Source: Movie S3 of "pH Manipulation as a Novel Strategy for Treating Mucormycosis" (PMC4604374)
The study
Mucormycosis is an infection caused by Mucorales fungi, whose spores germinate and grow as invasive hyphae. The authors expose spores of several Mucorales species to acetic acid and to other acids, and test what this does to germination, growth, survival and intracellular pH.

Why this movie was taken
It belongs to a set (Movies S1 to S5) in which Rhizopus microsporus spores (clinical isolate 12.6652333), not yet germinated at the start, were filmed at different acetic acid concentrations. The file number suggests Movie S3, but there is no detailed caption, so the concentration in this movie is not known; the culture medium (Sabouraud broth or RPMI with serum) is also not stated. Single greyscale panel; no fluorescent marker is described for this imaging. Nikon Eclipse Ti microscope, 20x long-working-distance objective. The printed clock runs from 0 to 1080 min (18 h) over 217 frames, so about 5 min per frame. No scale bar is given.

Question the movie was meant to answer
Does the spore change in size or shape, or germinate, over 18 h in this condition, and if so when?

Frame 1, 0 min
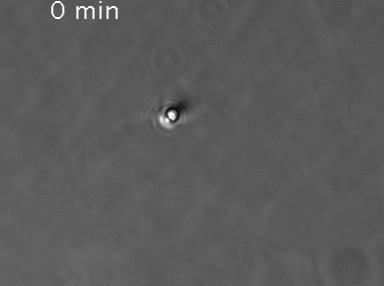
The organism is a single sporangiospore of *Rhizopus microsporus*, the dispersal cell from which mucormycosis starts. A tough wall encloses a dense, dehydrated cytoplasm with stored reserves and nuclei held at low metabolic activity. In other work on Mucorales, nutrients and water break this dormancy: the spore takes up water, restarts metabolism and protein synthesis, loosens and adds wall, and swells evenly over a few hours. Growth then becomes polarised, and a germ tube emerges and extends as a hypha.

Acetic acid can interrupt that sequence. Its undissociated form crosses the membrane and releases protons in the near-neutral cytoplasm, so the cell must spend ATP pumping them out, and internal pH may fall too low for metabolism to restart. The acid dose here is unknown, so the spore's behaviour must show whether it swells, germinates or stays arrested.

At 0 min the spore is ungerminated: it is small, compact and roughly round, with no germ tube. Its strongly refractile centre inside a dark rim fits dense, poorly hydrated contents, although the bright and dark flanks are contrast optics rather than outgrowths. A resting spore and a dead one could look alike at this point, so viability cannot yet be judged.

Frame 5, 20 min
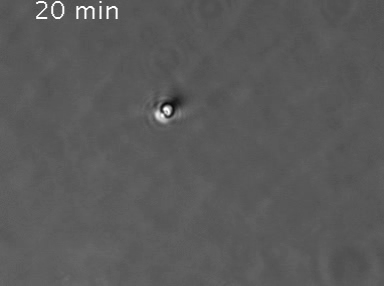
The spore has not begun any visible growth in the first 20 min: its outline stays compact and roughly round at about the same size, its interior remains strongly refractile, and no germ tube has appeared. The contents therefore still look dense, with no sign of large-scale water uptake. The slight change in the pattern of its bright centre is most likely a small focus difference rather than reorganised cytoplasm. The spore's small shift in position is passive, since sporangiospores have no means of moving themselves.

This does not yet point to acid inhibition. In untreated Mucorales, swelling takes hours, so a healthy spore would look much the same now. Acetic acid, if present at an effective dose, could probably enter and acidify the cytoplasm within minutes, but unlabelled imaging cannot show internal pH. The spore may be waking, held in check or already dead; only later swelling, or its absence, can separate these.

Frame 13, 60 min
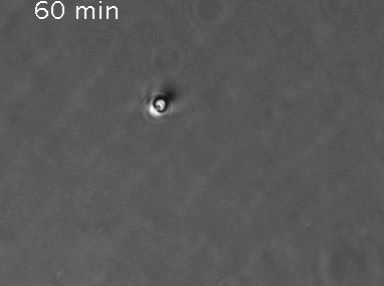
The spore still shows no visible growth after an hour: the dark rim encloses about the same area as at 20 min, the outline stays round, the contents remain strongly refractile and no germ tube has emerged. Any water uptake so far is therefore too small to detect here. The notch that now cuts into the bright centre was partly visible at 45 and 50 min, lost at 55 min and back at 60 min, without any change in outline. A separate spore filmed in a companion recording has gained a similar notch by 60 min, so a small change of focus is a better explanation than an internal rearrangement in this cell.

An hour without swelling is still compatible with normal waking, since the earliest steps, such as mobilising reserves and restarting protein synthesis, need not change the spore's size. It is equally compatible with acid holding the cytoplasm too acidic for those steps, or with death. The coming hours, when untreated Mucorales spores usually swell clearly, are more informative.

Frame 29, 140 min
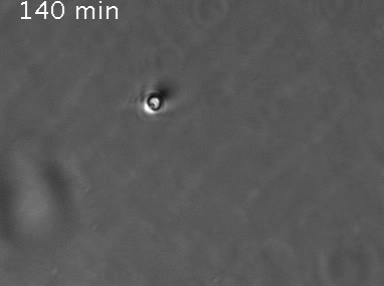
The spore remains in its ungerminated form through 140 min: the dark rim encloses about the same area as at 60 min, the outline is still round and no germ tube has emerged. Its contents stay strongly refractile, so there is no sign of the large water uptake and wall loosening that drive swelling. The notch in its bright centre recurs on the same side but widens and narrows between views, and spores in a companion recording of this set show a similar notch over the same period. It therefore probably reflects how the spore refracts light at this focus, and it does not show growth.

In a companion recording where the spore later germinates, the spore is already about 15% wider by this time, although the conditions there are not known. In other work, untreated Mucorales spores in rich medium also begin to swell within the first few hours. The lack of swelling now leans slightly toward inhibition, perhaps because the cytoplasm is too acidic to restart biosynthesis. Slow waking or death remains possible. The blurred shape that has just appeared far from the spore is out of focus and unconnected to it, so it is not a hypha from this cell.

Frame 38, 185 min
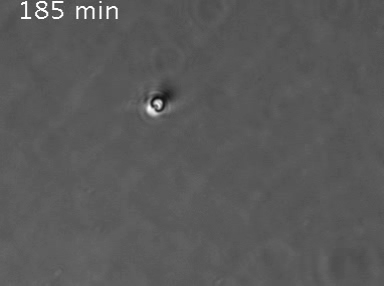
The spore has still not begun to swell or germinate at 185 min: its dark rim encloses about the same area as at 140 min, its contents remain strongly refractile, and no germ tube has emerged. Large-scale hydration and wall expansion therefore have not visibly started. The rim now looks open beside the notch, but this opening has varied between views without any change in overall size. Slight tilt or focus change explains it better than wall rupture or an emerging tube.

Three hours without measurable swelling adds some weight to inhibition, since many untreated Mucorales spores in rich medium are enlarging by this stage. If acetic acid is responsible, the cytoplasm is probably too acidic, or too short of ATP after proton export, to restart biosynthesis. Slow waking and death still fit, because an intact, refractile spore need not be alive. The distant blurred object had gone by 150 min, supporting the view that it was passing material rather than fungal growth.

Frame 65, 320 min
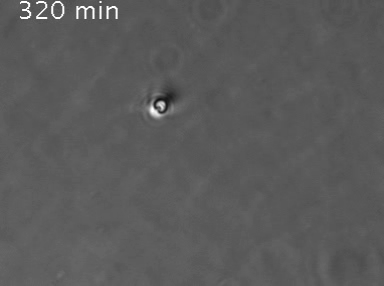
The spore remains arrested before visible swelling, now past five hours: its dark rim encloses about the same area at 320 min as at 185 min, it is still round and strongly refractile, and no germ tube has emerged. The notch keeps its side of the spore, but the gap in the rim beside it does not keep one form: it looked closed or nearly so in several views, such as 270 and 285 min, and is open again now. A gap that closes and reopens without any outward growth is better explained by focus or slight tilt than by wall rupture or an emerging tube.

In other work, most spores of the related *Rhizopus delemar* had germinated by 4 to 5 h in rich medium (PMC6158513), while a different clinical *R. microsporus* isolate had only swollen, from 4.6 to 7.3 µm on average, after 6 h in its own assay (PMC8926845). In two companion recordings of this set, spores have already swollen strongly and put out germ tubes by 320 min, so this experiment does support growth under some of its conditions. Inhibition is therefore more plausible here, probably because acid stress blocks the restart of biosynthesis. The spore has not visibly burst or lost its contents, but that does not show it is alive. With this movie's dose unknown, a slow or non-viable spore remains possible.

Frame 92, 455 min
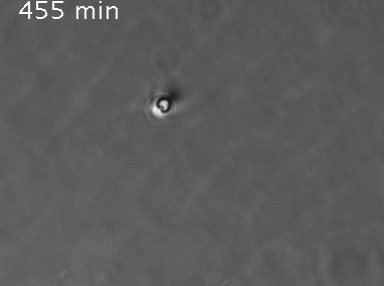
The spore is still arrested before visible swelling at 455 min, more than seven and a half hours in: its dark rim encloses about the same area as at 320 min, its contents remain strongly refractile, and no germ tube has emerged. The notch was less distinct at 340 min and clear again by 365 min with no change in size, so focus or slight tilt affects how it looks, even if a fixed feature lies beneath. Neither reading implies growth.

In other work, many untreated *Rhizopus* spores in rich medium have germ tubes by this age, and in a companion recording one spore of this set has already become a branched hypha, so an ordinary lag is becoming a weaker explanation. If acid is responsible, the cytoplasm may be staying too acidic for biosynthesis and wall expansion to restart. Exhausted ATP need not be the reason: in growing yeast, an acetic acid dose that stopped growth depleted ATP less than a milder dose that only slowed it (PMC3678083). A dead spore could look the same; late swelling would show that the block was reversible, but continued arrest would not prove killing.

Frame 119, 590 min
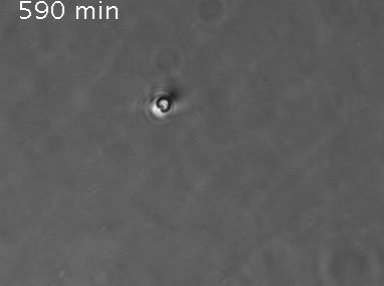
The spore stays arrested before visible swelling at 590 min, nearly ten hours in: its dark rim encloses about the same area as at 455 min, its contents are still strongly refractile, and no germ tube has emerged. The rim looked almost closed beside the notch around 480 to 490 min and again around 550 to 560 min, and reopened each time with no change in size. A separate arrested spore in a companion recording fluctuates in step with this one, which points to the focus of the instrument rather than to events in the cell.

The spore has neither swollen nor visibly shrunk or emptied, so there is no sign of wall failure or gross loss of contents. If acid is holding it, the block has probably not eased enough for biosynthesis and wall expansion to restart. How much energy the cell is spending on proton export is unknown: a spore that never left dormancy may pump little, and a dead one not at all. A single unlabelled spore cannot distinguish these states.

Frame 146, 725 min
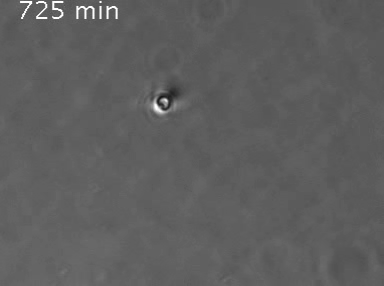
The spore remains arrested before visible swelling at 725 min, just over twelve hours in: its dark rim encloses about the same area as at 590 min, its contents are still strongly refractile, and no germ tube has emerged. The rim looked closed around 660 min, open beside the notch at 700 min and closed again now, with no accompanying growth, so the gap is not a lasting breach in the wall or a germination site.

A fungus that adapts to a weak acid can restore its internal pH or consume the acetate, and would then be expected to resume growth after a long delay. This spore shows no such late escape so far. If acid is the cause, the block has probably held at or before the switch to water uptake and wall expansion. Stored reserves could keep a dormant spore alive this long, so persistence without growth still does not separate reversible arrest from death.

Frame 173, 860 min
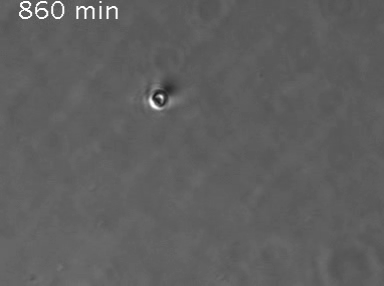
The spore remains ungerminated at 860 min, more than fourteen hours in: its outline is still round and about the same size as at 725 min, and no germ tube has emerged. Its bright centre has shrunk gradually since about 740 min to a little over half its area at 725 min, leaving a wider dark region beside it. Lower refractility could mean that the contents are hydrating or degrading, but hydration during waking should come with swelling, and there is none. Focus is the simpler explanation. The centre of a separate arrested spore in a companion recording also turns crescent-like over this period, the two spores fluctuated in step until about 825 min, and the out-of-focus ring near this spore has weakened. A lasting change of focus would look much like this, so persistence alone would not establish altered cytoplasm.

The spore therefore still shows no late escape. If acid is responsible, any recovery of internal pH or loss of acetate from the medium has probably not been enough to restart wall expansion. Continued arrest is also what a dead spore would show, so regrowth in acid-free medium would be needed to tell them apart.

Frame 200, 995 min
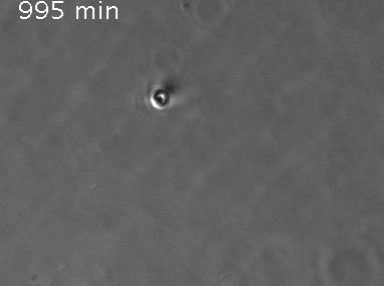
The spore remains ungerminated at 995 min, more than sixteen and a half hours in: it has neither swollen nor shrunk measurably since 860 min, its outline is still round, and no germ tube has emerged.

The smaller bright centre, with its wide dark wedge, has stopped shrinking and held nearly the same extent since 860 min, and the remaining crescent is strongly refractile. A lasting shift of focus would keep it small in this way. A slow local change in the contents is possible, but wholesale hydration or emptying is not evident.

The spore has therefore shown no escape well beyond the usual lag in rich medium. In other work with this same isolate, a bacterial supernatant that blocked germination still let the spores swell (PMC6450908), so the lack of both steps here suggests an earlier block. If acid is responsible, it has probably kept the cell from reaching the wall-expansion stage, whether by holding it dormant or by killing it. One unlabelled spore cannot show which.

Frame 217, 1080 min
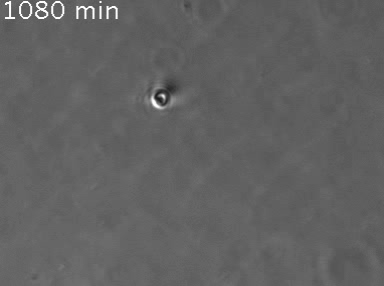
The spore ends the 18 h recording ungerminated and without detectable swelling: between 995 and 1080 min its round outline keeps the same size and no germ tube emerges. The bright crescent and dark wedge persist with only small fluctuations, so the contents show no progressive clearing. A lasting focus change is the likelier explanation, since separate arrested spores in a companion recording end with similar crescents, but a local change in the cytoplasm is not excluded.

For this cell, the answer to the movie's question is that neither visible swelling nor germination occurred. Spores in two companion recordings of this set had become hyphae long before this, and healthy *Rhizopus* in rich medium usually would have too, so a block before wall expansion is likely. Acetic acid could impose it by keeping the cytoplasm too acidic to restart biosynthesis, although earlier metabolic waking would be invisible here. Without a known dose, a control known to be untreated or an acid-free recovery test, this arrest cannot be assigned to reversible inhibition, killing or a spore that was non-viable from the start.

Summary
A *Rhizopus microsporus* sporangiospore keeps dense cytoplasm and reserves inside a tough wall. In other work, nutrients and water restart its metabolism, the spore swells over hours, and polarised growth then pushes out a germ tube. Undissociated acetic acid can enter and release protons in the cytoplasm, which may stop this programme.

This spore showed none of the visible growth steps. It was compact, round and strongly refractile at 0 min. It kept nearly the same outline at 140, 455, 725 and 1080 min and formed no germ tube. A notch in the bright centre was partly visible by 45 min, clear by 60 min and varied between views. From about 740 to 860 min the bright centre shrank gradually to a crescent beside a dark wedge and then held steady, but the spore did not enlarge, collapse or burst. In companion recordings of the same set, one spore was about a third wider by 185 min and had a germ tube by about 290 min, and another began its tube at about 235 min. Three spores in a further recording stayed ungerminated like this one. The cell was therefore probably blocked before major wall expansion. Acid may have kept it dormant, stopped early waking or killed it; it may also have been non-viable from the start.

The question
The movie answers the descriptive question clearly for germination: this spore formed no germ tube in 18 h, as the frames from 0 to 1080 min show. It also did not swell detectably. The spore stayed round, and its dark rim at 1080 min is no wider than at 0 min; the rim line is if anything about a tenth narrower, which the focus drift could produce. The same kind of measurement shows the rim of the germinating companion spore more than doubling in width before its tube emerged. A change of a few per cent cannot be excluded, and the internal changes do not establish a change in cell shape.

The movie does not show why growth failed. One spore, an unknown dose and companion recordings of unknown dose cannot establish acid inhibition or separate it from death.

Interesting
1. The refractile centre shrinks between about 740 and 860 min while the outline holds. Separate arrested spores in a companion recording also become crescent-like, and one of them fluctuates in step with this spore until about 825 min, so focus is the likeliest cause. The slow trend is stronger here, so gradual hydration or degradation of the cytoplasm is not excluded. Focus stacks with refractive-index imaging, plus a viability dye, would test this.

2. The spore neither swells nor germinates, and these steps can be separated. In other work with this isolate, a bacterial supernatant that starved spores of iron blocked germination but not swelling (PMC6450908). The block here therefore probably acts earlier, before water uptake and wall expansion. I am confident of the missing swelling, less so of its cause. Following swelling and internal pH in many spores across known acid doses would test this.

3. The spore keeps its gross form for 18 h without bursting or collapsing. If acid caused the arrest, it did so without obvious wall failure, which would fit dormancy or death with the wall intact. I am confident of the form, not of the membrane's integrity or of viability. Washing spores into acid-free medium at several times, with membrane-integrity and internal-pH probes and untreated controls, would separate these.

